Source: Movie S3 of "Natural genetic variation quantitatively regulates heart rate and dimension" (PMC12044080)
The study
The authors measure embryonic heart rate in inbred strains of medaka (Japanese rice fish), use a cross between two strains to look for genome regions linked to heart rate, and then edit twelve candidate genes in embryos to test whether they matter for the heart.

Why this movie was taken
It documents the heartbeat after CRISPR-Cas9 editing of six of the candidates. Six panels, each a different live injected embryo (F0 crispant, so editing may be mosaic), labelled with the targeted gene: top row, left to right, irf1, zrsr2, gpc5a; bottom row pcdh17, gse1, sec61a1. No control embryo is included. Embryos are 4 days post fertilization, raised at 28 °C. The injected line carries heart reporters (myl7::EGFP and myl7::H2A-mCherry), but these frames appear to be ordinary colour light images, with no reporter fluorescence evident. The movie lasts 10 s, played in real time (124 frames, about 0.08 s apart if evenly spaced). No clock or scale bar is printed.

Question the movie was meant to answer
What do the heart's form, position and beating look like in embryos edited for each of these genes?

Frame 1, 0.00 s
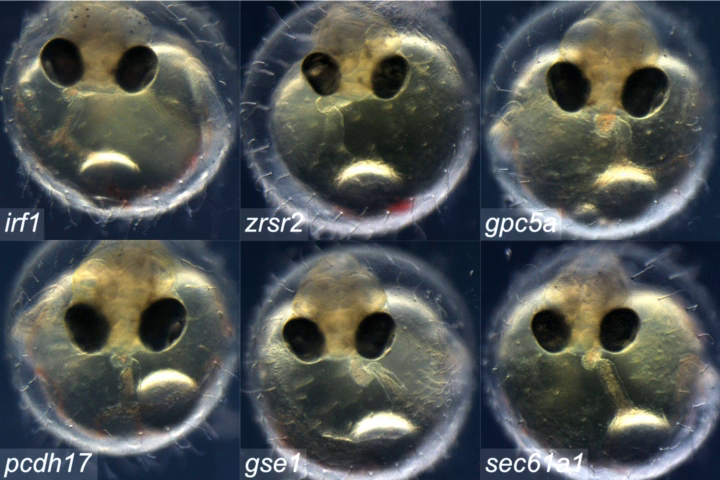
Each panel shows a live medaka embryo in its chorion, with the head and pigmented eyes lying over a large yolk. The heart hangs beneath the head on the yolk surface. In normal teleosts, veins crossing the yolk return blood to the sinus venosus and atrium. The atrium fills the ventricle, which ejects through the outflow tract toward the gills and aorta. Pacemaker cells at the inflow end set the rhythm, and looping later brings the two chambers side by side. The movie asks whether editing each gene disturbs this form, position or beat.

At this instant the hearts differ in position and filling. In the sec61a1 and pcdh17 embryos, a small chamber under the head continues into a long tube over the yolk. That layout alone is not abnormal, because the medaka heart is described as a linear tube from 3 to 5 days [PMC11346936]. The gpc5a heart holds reddish blood in a midline chamber beside a pale tube, and the gse1 heart lies toward one eye. The irf1 heart lies off the midline, with a small blood-tinted chamber under the inner edge of one eye and a faint tube leading to a blood-filled inflow. The zrsr2 heart has two chambers but no obvious blood, which is instead concentrated at the far yolk margin, probably because little is returning. Eyes and heads are well formed, so gross developmental failure is unlikely. One frame cannot show beating, and mosaic editing without a control limits attribution to each gene.

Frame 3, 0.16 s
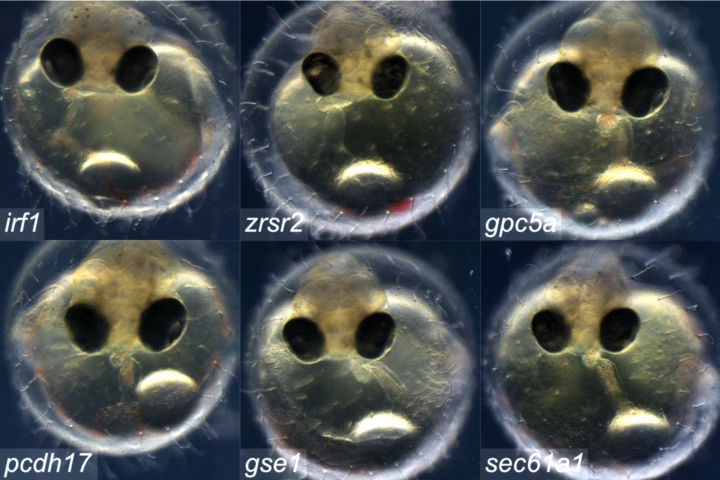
The hearts are beating: within 0.16 s, blood shifts between chambers in several embryos. In the gpc5a and gse1 hearts, the chamber under the head shrinks and pales while blood advances into the adjoining tube, so this chamber, probably the ventricle, is ejecting as the tube, probably the atrium, refills. The sec61a1 and pcdh17 hearts are later in the cycle. Their small chamber is already nearly empty, and blood in the tube gathers toward it as the upper end of the tube widens, as if the atrium is about to deliver its load. In normal hearts, conduction delay at the atrioventricular canal separates the two contractions.

The zrsr2 heart also contracts: its upper chamber flattens as its tube broadens, the same opposite movement of two chambers, yet it carries no obvious blood. The blood at the far yolk margin has not moved, so contraction there seems to transport few blood cells. In the irf1 heart, a little blood enters the tube below the chamber under the eye. Less than a full cycle is confirmed, so rate and rhythm remain open.

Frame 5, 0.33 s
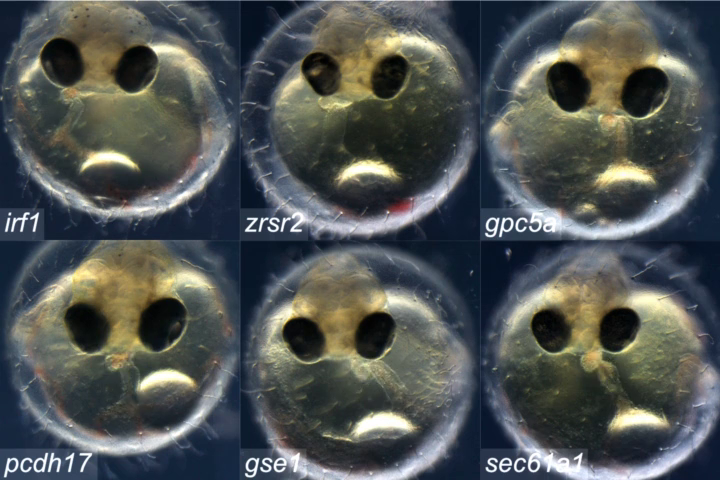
The other half of the beat now appears: the inflow tube contracts and the chamber under the head fills. In the pcdh17 and sec61a1 embryos, the blood-filled tube narrows and pales while the small chamber reddens and swells. This reversal strengthens the reading of tube as atrium and chamber as ventricle, with conduction ordered from inflow to outflow. The irf1 heart does the same off the midline: a blood slug passes up its tube at 0.24 s, and the ventricle beneath the eye reddens and swells by 0.33 s.

The gpc5a and gse1 hearts are half a cycle away. Their ventricles keep shrinking and lose most of their blood while the atria load and broaden, so these ventricles are still in systole.

The zrsr2 ventricle flattens further and its atrium broadens, so the chambers keep moving in opposition although they stay bloodless and the distant pool remains stationary. More cycles are needed to judge rate and regularity.

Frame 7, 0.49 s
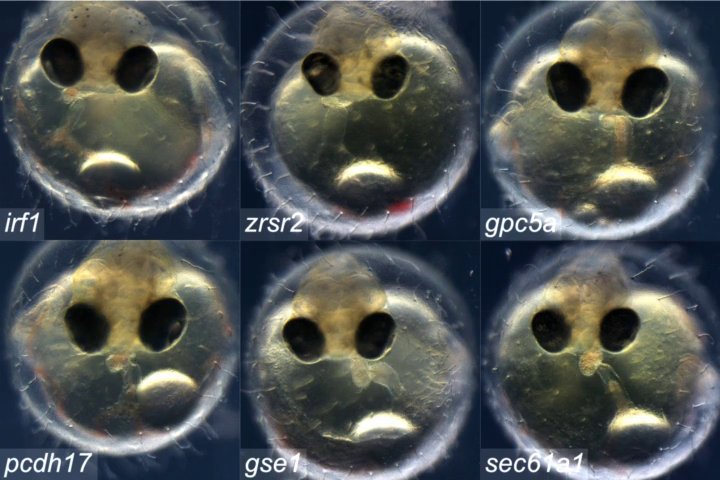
The hearts are now at different points in the cycle, as expected of unsynchronised embryos. The gse1 atrium begins to empty into its ventricle: blood gathers in the upper tube at 0.41 s, then the tube clears and the ventricle swells and takes up blood by 0.49 s. The sec61a1 ventricle is also full, extending over the yolk, while the upper atrium is clear and blood lies nearer the inflow end, probably the next venous return.

The gpc5a heart is finishing the ejection under way since 0.16 s. Its ventricle is now small and nearly bloodless, and the atrium keeps loading and reddening. No second beat has begun in this heart, so its rate cannot yet be estimated.

The pcdh17 and irf1 ventricles stay filled, and the irf1 tube is pale with blood remaining near its inflow end. The zrsr2 heart pauses with its ventricle flat and its atrium broad, the same phase as gpc5a, and its pooled blood stays put.

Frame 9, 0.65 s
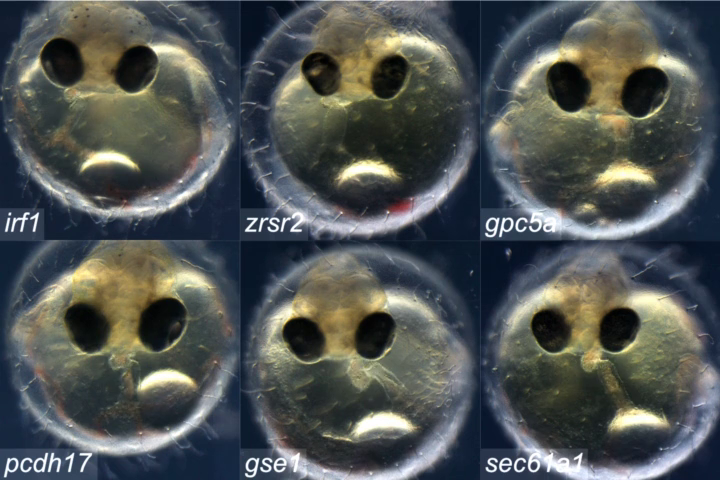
Ventricular ejection now dominates. In the sec61a1 and pcdh17 embryos, the ventricle contracts and pales while blood refills the tube, so the atrium relaxes and loads during ventricular systole. The sec61a1 ventricle clears first at its yolk-facing end, and its remaining blood lies toward the head, probably being driven to the outflow. The irf1 ventricle beneath the eye also loses its red tint, so this off-midline heart ejects as well as fills. The gse1 ventricle lags behind: it is fullest at about 0.57 s and still holds most of its blood, while its drained atrium starts to reload from the inflow.

The gpc5a heart is in the opposite phase. Its atrium stays full until 0.57 s, then shortens quickly by 0.65 s, packing blood against the ventricle, which begins to fill. Its ventricle was last full at the start of the movie, so one cycle takes roughly 0.65 to 0.7 s. The sec61a1 and pcdh17 hearts are back near their starting state, hinting at cycles of similar order, but sampling is coarse.

The zrsr2 ventricle becomes still smaller beneath a broad atrium, as at the end of systole, and its pooled blood remains unchanged.

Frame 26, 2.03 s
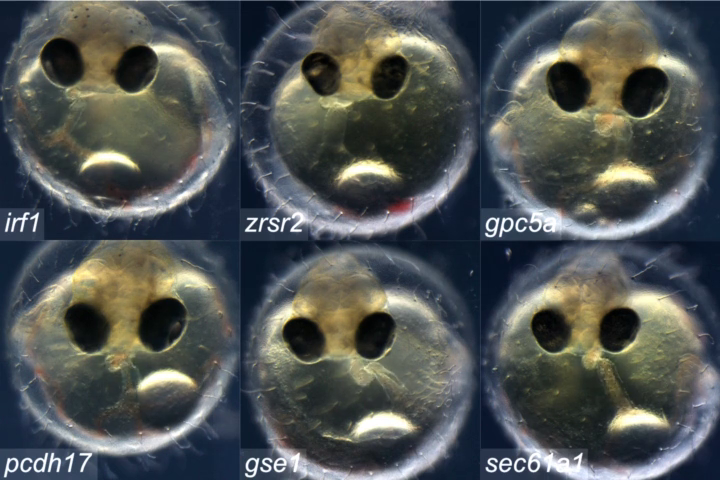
All six hearts keep beating with no visible arrest, but the irf1 heart skips ventricular beats. Its atrium sends blood up the tube at about 0.89 and 1.54 s. After the first of these the ventricle refills only in part and then sits through to 1.46 s without contracting. Only after the second does it fill fully and eject, emptying by about 2.1 s. One ventricular contraction for two atrial ones suggests 2:1 atrioventricular conduction, in which every other impulse fails to activate the ventricle, although more cycles are needed.

The sec61a1 heart gives the clearest one-to-one cycle. Its ventricle fills near 1.06 s and again at 1.71 s, then ejects while the atrium refills by 2.03 s, a cycle of about 0.65 s or one and a half beats per second. The gpc5a ventricle fills at 1.38 s, ejects from about 1.54 s, and fills again by 2.03 s, also about 0.65 s. The gse1 chambers alternate too, while the pcdh17 ventricle fills at 1.14 and 1.87 s, a slightly longer interval.

The zrsr2 atrium narrows as its ventricle bulges at 0.73 s and again near 1.63 to 1.71 s, so both chambers contract in turn. They stay bloodless and the pool stays put, so the defect probably lies in filling or flow, not in absent contraction.

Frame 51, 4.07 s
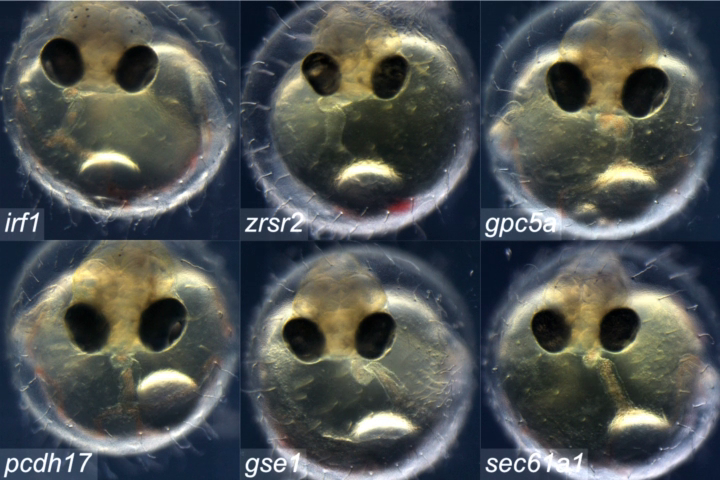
The hearts keep their rhythms through this interval, and none changes form or position. The irf1 pattern repeats: its atrium contracts near 2.1, 2.8, 3.4 and 4.1 s, but its ventricle empties fully only near 2.1 and 3.4 s, holding its blood through the contraction between. A stable two-to-one ratio fits atrioventricular block better than a weak or slow pacemaker, because the atrium keeps its pace.

In the sec61a1 embryo, the full atrium shortens into the ventricle from 3.58 s, and the ventricle peaks at about 3.66 to 3.74 s. It then ejects toward the head while the atrium reloads, returning to its 3.41 s state by 4.07 s, again about 0.65 s per cycle.

The gpc5a atrium loads gradually from 3.66 s, then empties abruptly into the ventricle between 3.98 and 4.07 s. Filling probably depends on slow venous return, and emptying on rapid atrial contraction. The gse1 chambers alternate at a similar pace. The pcdh17 ventricle fills at 2.68 and 3.50 s, a longer cycle of about 0.8 s.

The zrsr2 tube narrows and widens at a similarly long interval without visible blood while the distant pool stays fixed, supporting a heart that contracts but moves few blood cells. Without a control, these rates cannot be called slow.

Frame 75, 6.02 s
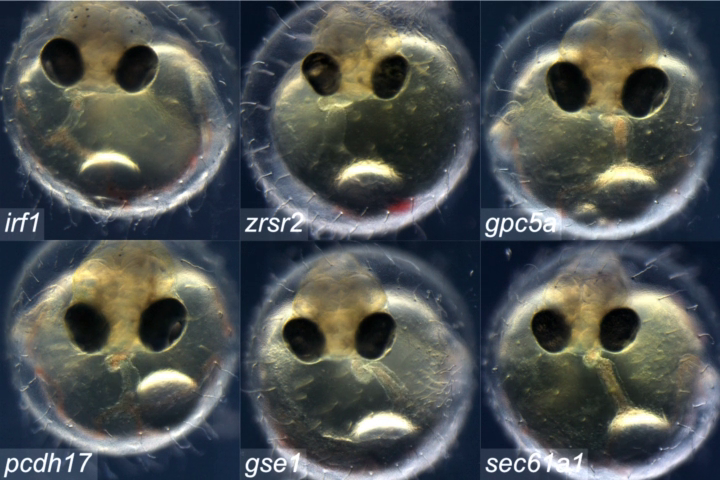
Five hearts keep a regular one-to-one rhythm, and none has arrested or changed form or position since 4.07 s. The sec61a1 ventricle is fullest at 5.61 to 5.69 s, about 1.95 s after its previous noted peak, as that peak was after the one before. That is three cycles of 0.65 s each time, so the pacemaker is steady within this sampling.

Its atrium also shows how the beat spreads. The tube narrows first toward its inflow end at 5.45 to 5.53 s, packing blood against the ventricle, which swells by 5.61 s. Excitation therefore probably starts at the inflow and crosses the whole atrium before reaching the ventricle.

The irf1 heart keeps its two-to-one pattern. Its ventricle empties near 4.7 s and not again until about 5.9 s, although the atrium contracts in between, so the pacemaker and atrium are regular while transmission to the ventricle, or the ventricle's response, fails on alternate beats.

The gpc5a atrium again empties abruptly at 5.37 to 5.45 s and then reloads slowly. The pcdh17 ventricle fills at 5.12 s and again by 5.93 s, and blood still moves through the gse1 heart. The zrsr2 atrium and ventricle still change shape in turn, yet carry no visible blood and the pool stays put.

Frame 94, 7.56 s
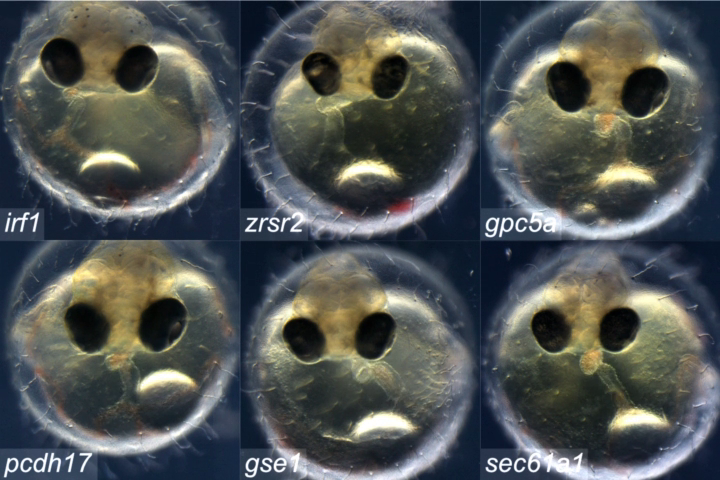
The hearts continue with no arrest or lasting change in shape. The sec61a1 ventricle is full again at 7.56 s, 1.95 s after the 5.61 s filling. This fits three more cycles of about 0.65 s, although the last, from 6.99 s, measures only about 0.57 s, within the coarse sampling.

The gpc5a and gse1 hearts return at 7.56 s to roughly their 6.91 s state, so their periods are similar. The pcdh17 ventricle is also full at both times, but its fillings start near 6.75 and 7.48 s, and over the movie so far they average about 0.8 s, so its rhythm is slower. In gpc5a and pcdh17 the atrium reloads over several frames, then gives up its blood within about one or two. The gse1 heart is now in the opposite phase, with a broad, blood-filled atrium beside a small, clear ventricle.

The irf1 ventricle fills near 6.8 s and empties by about 7.2 s, its only full contraction in this interval, while the atrium contracts near 6.6 and 7.2 s. These embryos therefore differ in rate and atrioventricular coupling as well as in heart position. From about 7.40 s the zrsr2 atrium narrows and its ventricle bulges, another ordered beat with no visible blood, and its distant pool stays put. Clear fluid may still move.

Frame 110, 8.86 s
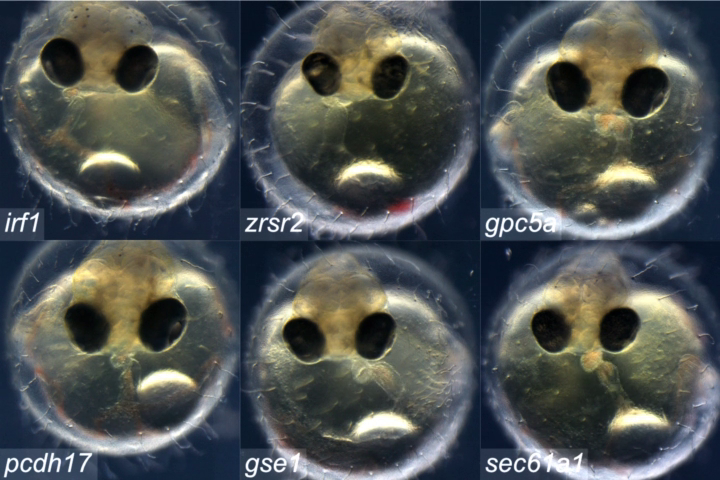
The sec61a1, gpc5a and gse1 hearts keep a cycle near 0.65 s, but the pcdh17 heart falls out of step. Its ventricle was full together with those of gpc5a and sec61a1 at 7.56 s. Now those two ventricles are filling while blood still occupies the pcdh17 atrium and its ventricle is clear. Its last filling began at 8.37 s, and its fillings have averaged about 0.8 s apart, so its pacemaker is slower and the phases drift apart. One mosaic embryo without a control cannot tie that to the gene.

In sec61a1, the ventricle is full at 8.21 to 8.29 s and empty by 8.70 s, when blood fills the atrium. The blood column is then shortened and packed against the ventricle at 8.78 s and enters it by 8.86 s, again fitting contraction that starts at the inflow. The gse1 atrium is full again after about two cycles.

The irf1 atrium contracts near 7.9 and 8.5 s, but the ventricle fills near 8.0 s, empties by about 8.5 s and then only partly refills, so the two-to-one pattern persists.

The zrsr2 tube narrows as its upper chamber bulges near 8.29 s, about 0.8 s after the previous such beat, so its chambers contract in order and also slowly. Its blood pool remains stationary.

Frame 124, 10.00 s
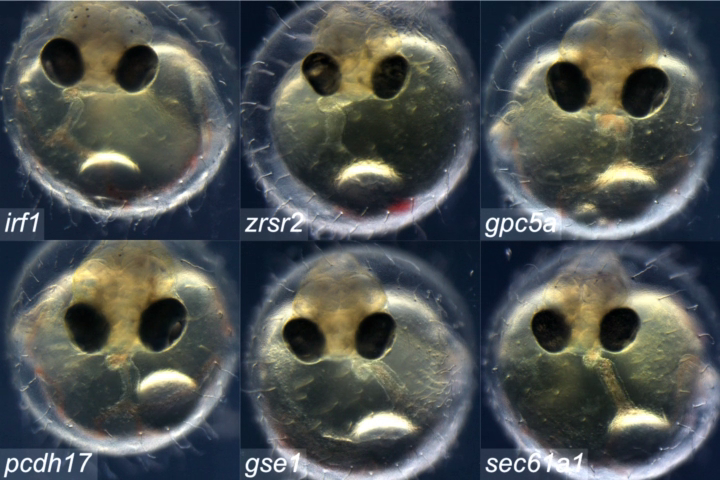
The hearts end the movie still beating, with no arrest or visible recovery of shape. In sec61a1, blood packs against the ventricle at 9.51 s, the ventricle is full at 9.59 to 9.67 s, and the atrium is loaded again by 10.00 s. The gse1 chambers follow a similar order.

The pcdh17 ventricle starts to fill at 9.19 s and again at 10.00 s, another cycle of about 0.8 s, so its slower rhythm holds to the end.

The irf1 atrium contracts near 9.2 s, the ventricle then fills and empties by about 9.76 s, and the next atrial contraction near 9.84 s refills it only partly by 10.00 s. The two-to-one pattern therefore never resolves.

The gpc5a ventricle fills at 9.27 s, only about 0.4 s after the previous filling, then again at 10.00 s. This could be a premature beat, but the ventricle empties and the atrium refills within a single frame at 9.11 s, so a gap in that recording is more likely.

The zrsr2 atrium stays broad over a small ventricle around 9.7 s, then narrows as the ventricle bulges at 10.00 s, while its blood pool stays put. Contraction persists there without visible blood-cell transport. Together, these embryos show altered position, filling and, in irf1, atrioventricular coupling, but without controls in this movie, gene-specific effects remain unproven.

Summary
In these embryos, venous blood enters an inflow tube, read here as the atrium, which contracts and fills a ventricle under the head. The ventricle then ejects as the atrium reloads. Five hearts visibly move blood this way. In sec61a1, the ventricle is full at 0.49 s, the atrium is loaded at 2.03 s, the ventricle is full again at 7.56 s and the atrium again at 10.00 s. It fills 15 times, about 0.65 s apart (roughly 91 beats per minute), with no skipped beat. The gse1 (about 92) and gpc5a (about 88) hearts run at a similar pace; one short gpc5a interval near 9.1 s is probably a recording gap. The pcdh17 (about 74) and zrsr2 (about 72) hearts are slower but regular. The irf1 heart is different: its atrium beats about 94 times per minute, but its ventricle empties only about 47 times, on every second atrial beat, from start to end. The zrsr2 heart has two chambers that contract in turn yet carry no visible blood, while blood stays pooled at the yolk margin. No heart arrests or changes its basic form.

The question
The movie answers partly. It shows varied position, filling and rhythm with beating retained. The sec61a1 and pcdh17 hearts have a small ventricle and a long, narrow atrium (0.00, 7.56 s). The gse1 heart lies to one side with a broad atrium (7.56 s), and the gpc5a heart is near the midline (0.00 s). The irf1 heart lies under the inner edge of one eye and shows a two-to-one atrioventricular pattern (0.89 to 2.11 s, repeated to 10.00 s). The zrsr2 heart is bloodless but beats in order (0.65 to 0.81 s). Control embryos in the study's other movies beat at about 83 and 89 per minute, and another group reports 85.5 at this age [PMC11346936]. The pcdh17 and zrsr2 embryos therefore look somewhat slow, but one possibly mosaic embryo per gene cannot establish that. A tubular atrium reaching over the yolk is present in those controls too, so length alone is not a defect.

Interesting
1. The irf1 ventricle answers every second atrial beat. It stays partly filled through the unanswered beat, so the pacemaker and atrium work while conduction through the atrioventricular canal, or recovery of the ventricle, probably fails. The same pattern appears in an rrad-edited embryo labelled 2:1 in another movie of the study, and terfenadine can produce 2:1 block in medaka [PMC7005164]. Confidence is high for the ratio, low for its cause and for a link to irf1. Voltage or calcium mapping in many embryos and stable mutants would locate the block.

2. The zrsr2 blood pool is strongly red and does not pulse while its heart beats empty. Red cells probably form, so circulation may fail through weak output, blocked return or vessel defects. Confidence is high for the stasis, low for the cause. Tracer injection, vessel and blood reporters, and mRNA rescue could separate these.

3. The irf1 and zrsr2 hearts lie to one side of the midline and gse1 to the other. In all six the ventricle lies on the same side of the upper atrium as in the controls, which argues against reversed looping; displacement or head tilt is more likely. Confidence is low. Score many embryos in a fixed ventral view, with myl7 imaging and laterality markers such as southpaw.

4. In sec61a1, blood packs along the atrium from its inflow end before the ventricle fills within one or two frames. This fits published accounts of the tubular medaka heart, in which a contraction wave starts at the atrial inflow [PMC11346936]. Confidence is moderate at this frame rate; high-speed imaging against controls would test it.

